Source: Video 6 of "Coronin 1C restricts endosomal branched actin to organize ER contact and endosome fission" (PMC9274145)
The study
The authors use live confocal imaging of cultured COS-7 cells (monkey kidney line) to ask how branched actin and its regulators, including the type I coronins (COR1A, COR1B, COR1C), behave on late endosomes. Late endosomes sort cargo into buds, which can separate from the main vacuole by fission.

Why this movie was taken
It is the knockdown condition, paired with a control-siRNA movie. The cell was treated with siRNAs against COR1A, COR1B and COR1C together. mCh-Rab7 labels late endosomes (shown in gray; the caption also says magenta, but the frames show gray). α-actin-mNG, a fluorescent nanobody against actin, labels actin (green). Three panels show the same region: left, Rab7; middle, actin; right, merge. Images were taken every 2 s, with playback at 4 frames/s; no clock is printed. The movie pauses, and arrows then point to actin-marked buds. Scale bar 1 µm.

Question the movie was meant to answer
Where is actin located on late endosomes and their buds when all three type I coronins are depleted, and does this change over time?

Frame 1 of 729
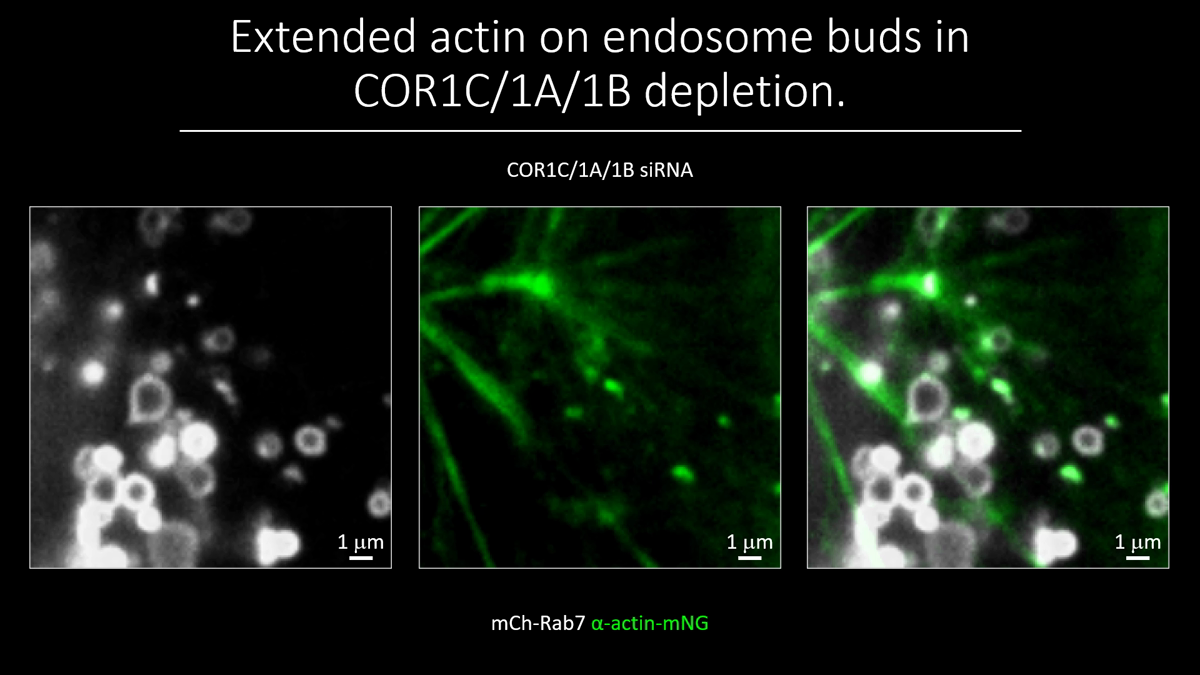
Late endosomes in this COS-7 cell are vacuoles whose membrane carries Rab7, and they sort cargo for recycling into small buds. From other work, the WASH complex activates Arp2/3 on endosomes to build branched actin at these sorting sites, and COR1C sits at the bud neck, where TMCC1-bearing ER is recruited to drive fission. Type I coronins bind actin filaments and Arp2/3 and can promote branch disassembly. With all three depleted, the movie asks whether actin stays confined to part of the bud or spreads along it.

At the start, Rab7 outlines many round vacuoles, roughly 1-2 µm across, crowded in one region (probably nearer the nucleus) and sparser elsewhere, so large late endosomes still form in these cells. Their rims mostly lack continuous actin. Instead, actin forms compact patches, several coinciding with small or elongated Rab7 structures beside the vacuoles, as expected for actin-coated buds. Some look isolated, and a single optical section cannot show whether they are attached buds, released carriers or small endosomes. The nanobody also labels thick stress-fibre-like cables, so actin overlapping Rab7 where cables meet or pass may not be endosomal. Whether these patches persist or move with their endosomes needs later frames.

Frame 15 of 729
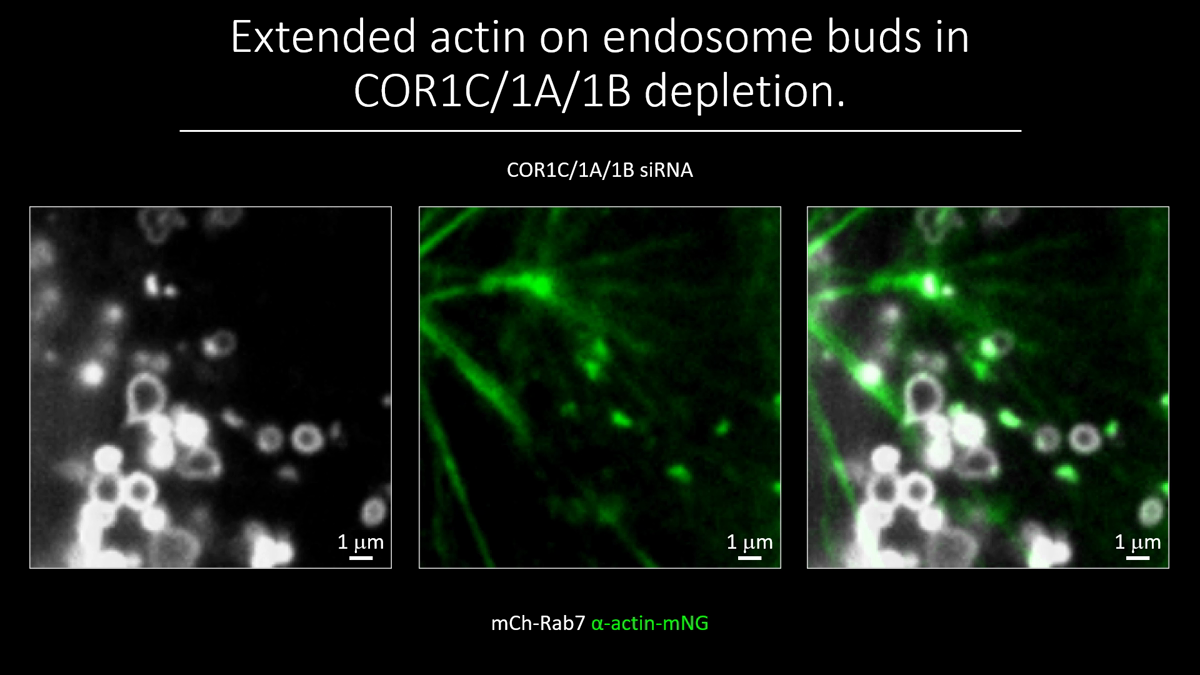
Actin stays with its Rab7 structures as they move, so at least some patches are physically coupled to endosomal membrane and are not cables crossing by chance. The clearest case is the elongated Rab7 structure between the vacuoles: it shifts about a micron toward the small round endosomes, and its actin travels with it, covering much of its length while the stress-fibre-like cables barely move. Microtubule motors or actin pushing could drive this, and the structure may be a free carrier or a bud whose vacuole lies out of plane.

On another vacuole, Rab7 brightens at one edge beside an actin patch, possibly a bud forming or rotating into focus. Other actin-positive buds keep their place beside their vacuoles, and no fission is visible. A small Rab7 punctum without obvious actin moves close to the bright Rab7 spot at the cable junction, so not every mobile Rab7 structure carries a detectable actin coat.

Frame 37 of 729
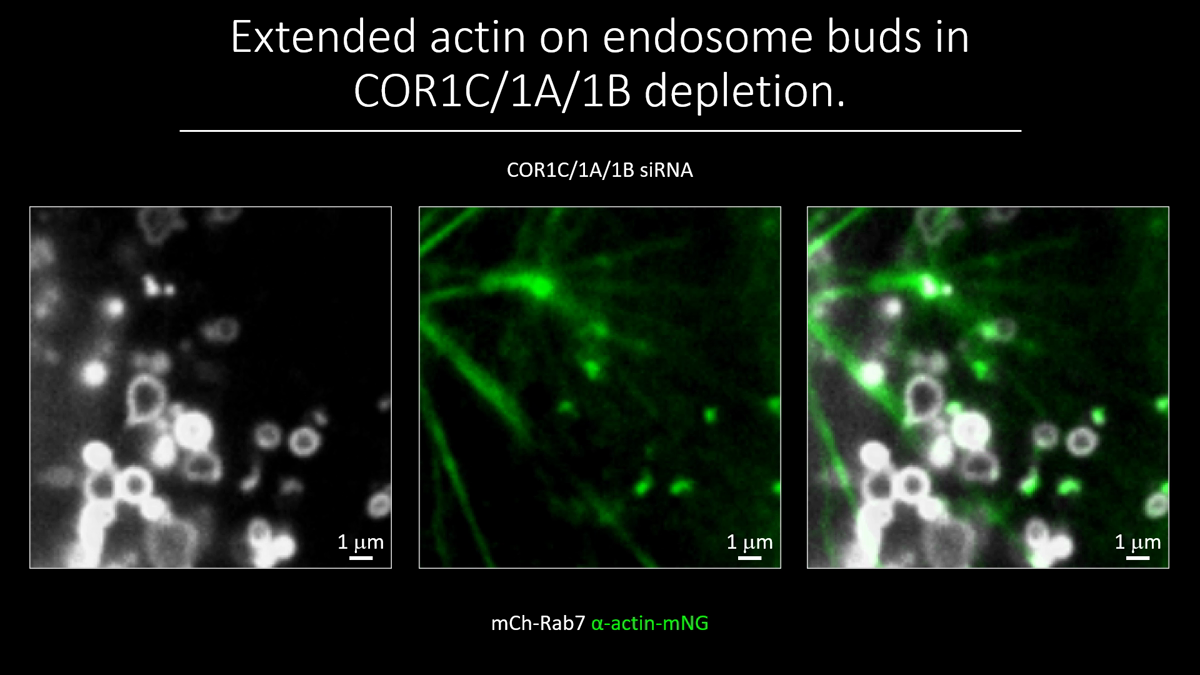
The mobile Rab7 structure keeps its actin through a fast run. After moving little at first, it turns and travels about 3 µm past the small round endosomes, mostly in the later part of the interval. That pace fits a microtubule motor better than actin pushing alone. Rab7 now forms a comma whose thin tail points toward the dimmer round endosome, with actin strongest on the thicker, far end. The tail could be a tubule still tethering a bud, or the trailing end of a free carrier, so this is not evidence of fission.

The bud on the neighbouring round endosome stays close while swinging partway around its rim, supporting attachment, and actin still covers much of it. The Rab7-bright edge I took as a possible new bud dims to about half, yet a bulge stays on its vacuole and its actin dips and then recovers. Defocus alone should dim both labels together, so this is probably a lasting, actin-coated bud that is turning. At the cable junction, the two Rab7 spots blend and then resolve again, which argues against stable fusion.

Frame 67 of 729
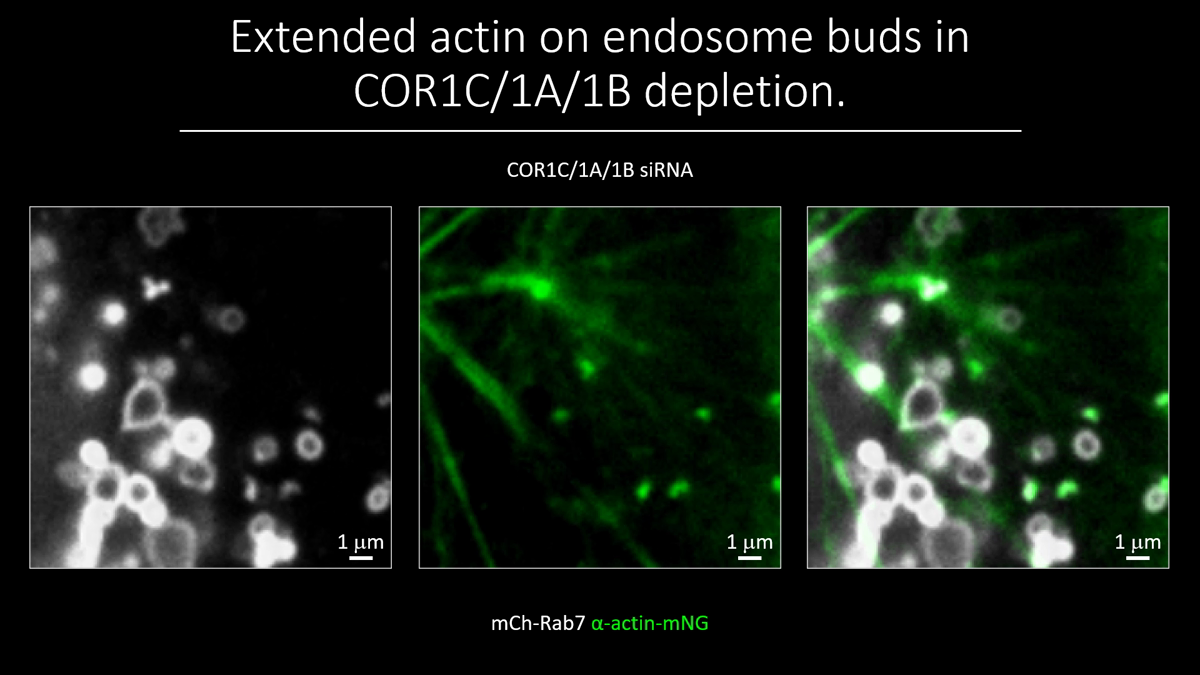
The fast run has ended, and the mobile Rab7 structure now stays near the dimmer round endosome, so its motor has probably let go or stalled, or a tether holds it. Its thin tail fades and the structure becomes a short, upright body. The tail may have been pulled in, left focus or broken, and no clear scission is visible. Actin persists over most of this body, though Rab7 extends past it at one end for a while. The adjacent bud-like structure also keeps a curved actin coat.

The brighter round endosome jumps about 0.7 µm, yet its actin-positive bud swings around it at nearly the same distance. That suggests a tether, although no continuous Rab7 neck is resolved.

On the dim vacuole below the cable junction, the lasting bud keeps its actin for most of the interval, then its Rab7 and actin fade together in the last image to about half or less, leaving a nearly plain ring. Because both labels fall together while the vacuole stays sharp, the bud has most likely tilted out of the section; detachment is possible, and nothing here points to actin disassembling on its own.

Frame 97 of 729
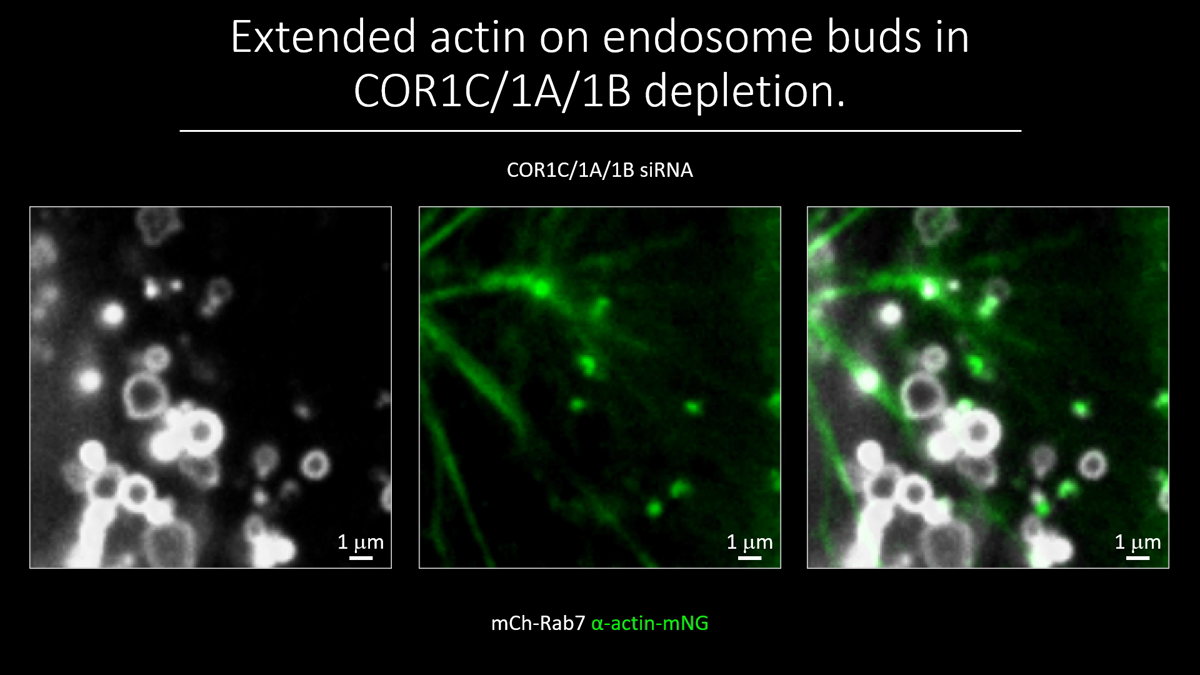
The actin-coated bud beside the brighter round endosome is parting from it. They stay about 1.5 µm apart for most of the interval, then separate to nearly 2.7 µm late on, mostly because the endosome moves away, while the bud keeps its actin. This weakens my earlier tether reading: the bud may have been released, a neck too thin to resolve may be stretching, or the two were only neighbours. Scission itself is not visible.

The mobile Rab7 structure nearly vanishes and returns, Rab7 and actin together, so it probably left focus without losing its coat. On return, actin favours one end and Rab7 extends beyond it, so coverage is not always complete.

The dim vacuole below the cable junction, a small endosome I will follow, moves about a micron and again shows its Rab7 bulge with actin along much of it. The same vacuole had only just lost sight of this bud, so the bud very probably tilted out of the section and back, with no detachment. One Rab7 spot leaves the junction without detectable actin, so that overlap was probably incidental.

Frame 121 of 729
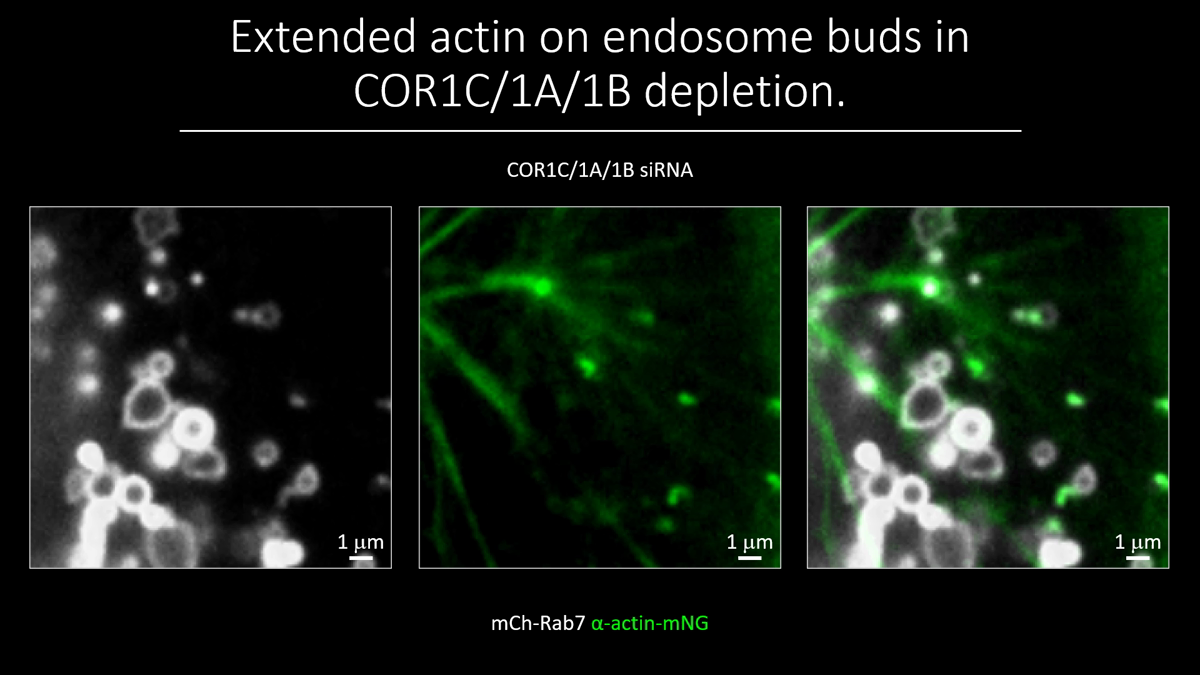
The brighter round endosome leaves its former bud behind and reaches another actin-coated structure. Its distance from the bud grows from about 2.7 to 3.7 µm, while the bud keeps its Rab7 and actin and drifts only about half a micron. A lasting tether is now unlikely: the bud was released, or was never attached. The vacuole meanwhile narrows to a teardrop aimed at the curved, actin-coated Rab7 structure that has lain between the two round endosomes from the start, and a Rab7 neck now appears to link them. Actin there turns from a comma into a hooked band reaching almost to the vacuole. Weak branch disassembly could let actin spread this way, but its bright part stays near 0.9 µm, so reorientation explains the change as well.

The small endosome near the cable junction travels about 2.5 µm while its bud swings about a quarter turn to trail behind it, which strongly supports attachment. The bud looks beaded, with actin brightest close to the vacuole and weaker overall than before.

The formerly mobile structure drifts about 0.9 µm beside a bright Rab7 cluster, brightens and then dims in both Rab7 and actin, probably leaving focus. No scission is visible.

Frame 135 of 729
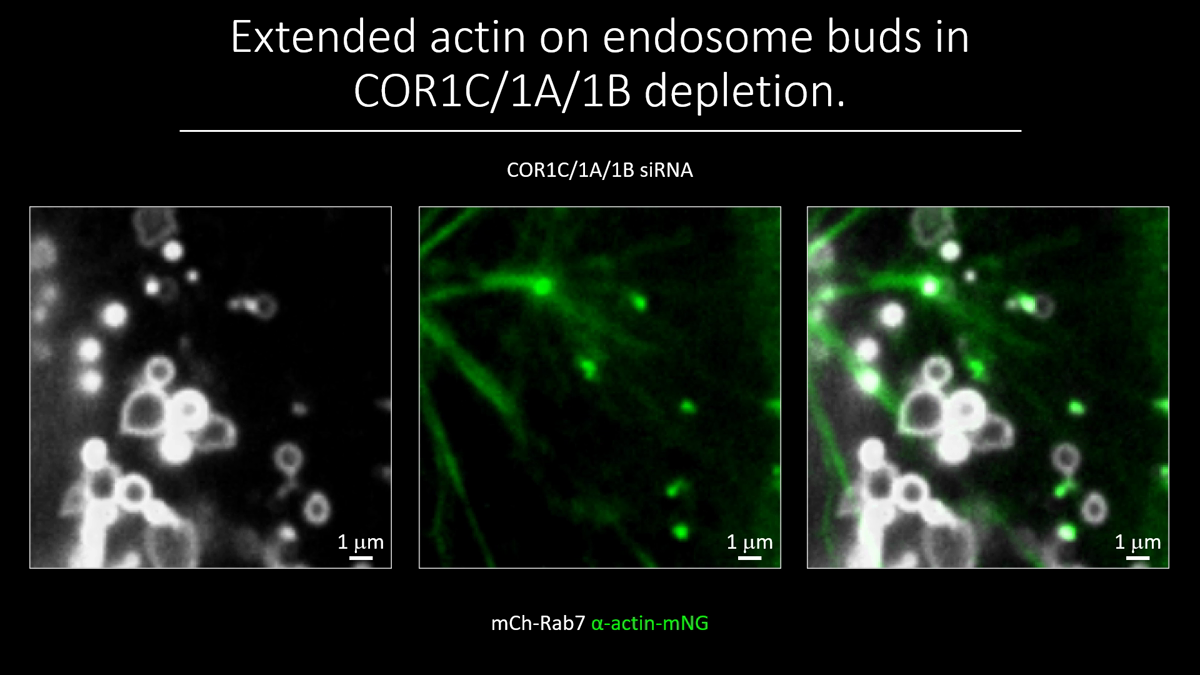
The brighter round endosome appears to lose the actin-coated bud it has just reached. The teardrop-shaped vacuole first keeps its Rab7 tail and hooked actin band, then late in the interval rounds up and moves off by over a micron, while the bud stays nearly in place. Scission is one explanation, and vacuole rounding fits release of tension in the neck. Yet the dimmer endosome has meanwhile moved in, and a thin Rab7 stalk now seems to join it to the bud. The bud may therefore have belonged to that vacuole, or have been passed or pressed between the two, so my earlier neck assignment is uncertain. Actin shortens from the hook to a compact, uneven patch, either because it rearranges or because the bud has turned.

Below, a bright Rab7 cluster leaves, probably from focus. Beside it, what is probably the formerly mobile structure emerges as a bright Rab7 punctum with strengthened actin, so its earlier dimming was not loss of its coat. Near the cable junction, the beaded bud persists, its actin brightening on the bead nearer the vacuole and leaving the outer one mostly bare.

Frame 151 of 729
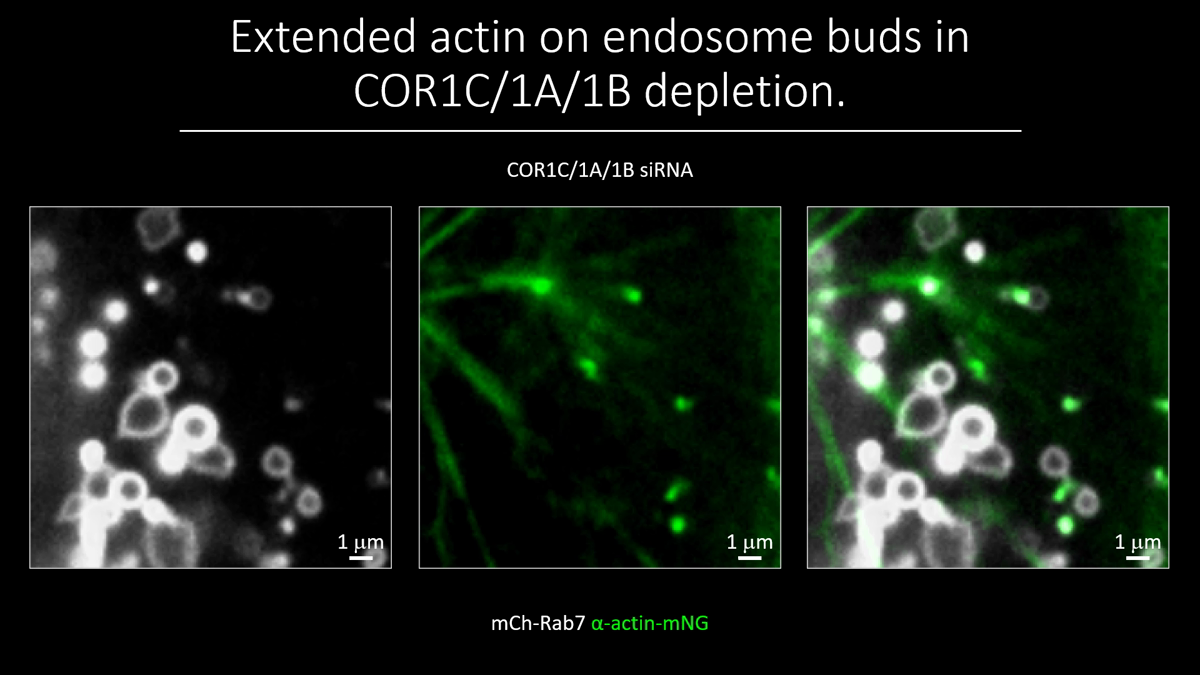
The actin-coated bud between the two round endosomes keeps its coat and nearly holds its place while both vacuoles shift about half a micron around it. The dimmer endosome keeps a roughly constant distance of about 1.4 µm, and the faint Rab7 stalk remains visible for part of the interval, which favours it as the parent. The brighter endosome moves back toward the bud, without a resolved neck, so its earlier departure is weaker evidence of scission than I suggested. Actin has changed from an uneven patch to a short rod along the bud, probably through modest rearrangement or rotation.

The small endosome near the cable junction drifts under half a micron with its beaded bud attached. Actin still favours the bead nearer the vacuole, so this pattern is lasting, and extension along the whole bud is not universal after depletion.

A small Rab7 punctum without detectable actin approaches the bright endosome near the junction and disappears. It may have fused, slipped behind it or left focus.

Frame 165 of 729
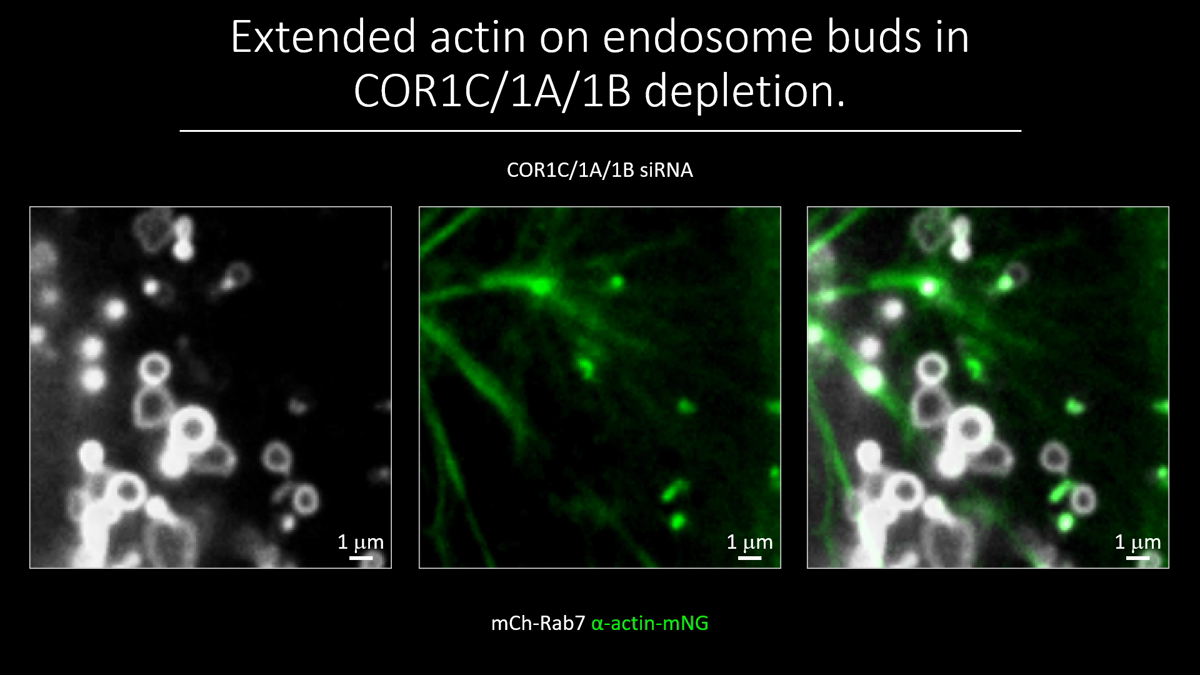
The small endosome near the cable junction keeps its actin-coated bud through another run. It barely moves at first, then late in the interval shifts about a micron, only partly toward the junction, and its bud swings from beside it to obliquely below. That start-and-stop motion fits intermittent motor pulling. Actin remains strongest on the bead nearest the vacuole, with weak signal reaching into the tail, where the outer bead is now harder to resolve, so it may have tilted out of focus.

The bud between the two round endosomes keeps an actin rod somewhat under a micron long, now more even along its length and directed toward the dimmer endosome's thin Rab7 stalk. This supports that parentage and shows that extended coverage can persist, though not how quickly filaments turn over beneath it. No scission is visible.

A second Rab7-bright endosome appears beside the one above the junction, and the two end up touching without detectable actin. Contact between neighbours is likelier than fission, but fusion cannot be judged.

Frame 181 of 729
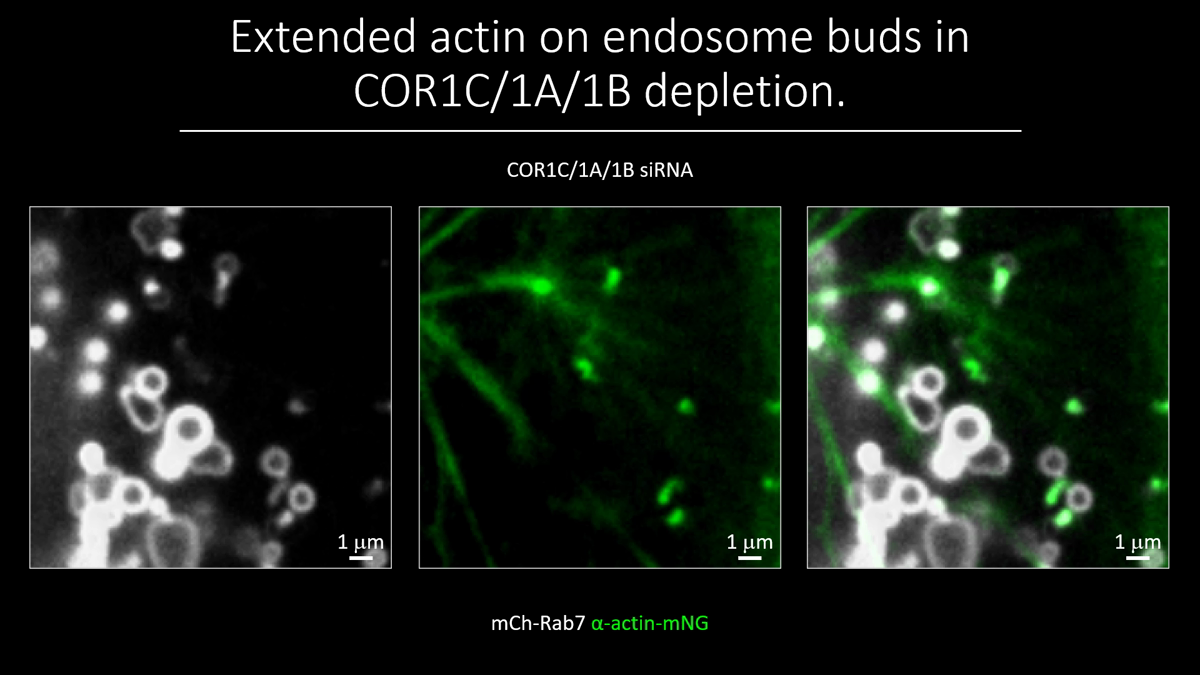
Actin now extends along the bud of the small endosome near the cable junction, from the vacuole side toward the tip, as the bud swings beneath its vacuole. A compact patch of about 0.5 µm becomes a rod nearly a micron long, while a faint Rab7 tail still extends past it. New branched actin, with slow removal of old branches after coronin loss, could produce this, but the bud may also have rotated to lie flatter in the section. Either way, my view that actin on this bud lastingly favours the inner bead needs softening.

The bud between the two round endosomes keeps its long coat, now slightly curved and reaching toward the dimmer one. Below it, the actin-coated Rab7 punctum elongates toward the brighter endosome. Since it is probably the structure that arrived here by a long run, it may be making contact with this vacuole, though a bud on an unresolved neck is not excluded.

The two touching Rab7 endosomes above the junction separate, arguing against fusion. A dim vacuole in the crowded region becomes elongated without obvious actin, so neighbours or motors may be deforming it.

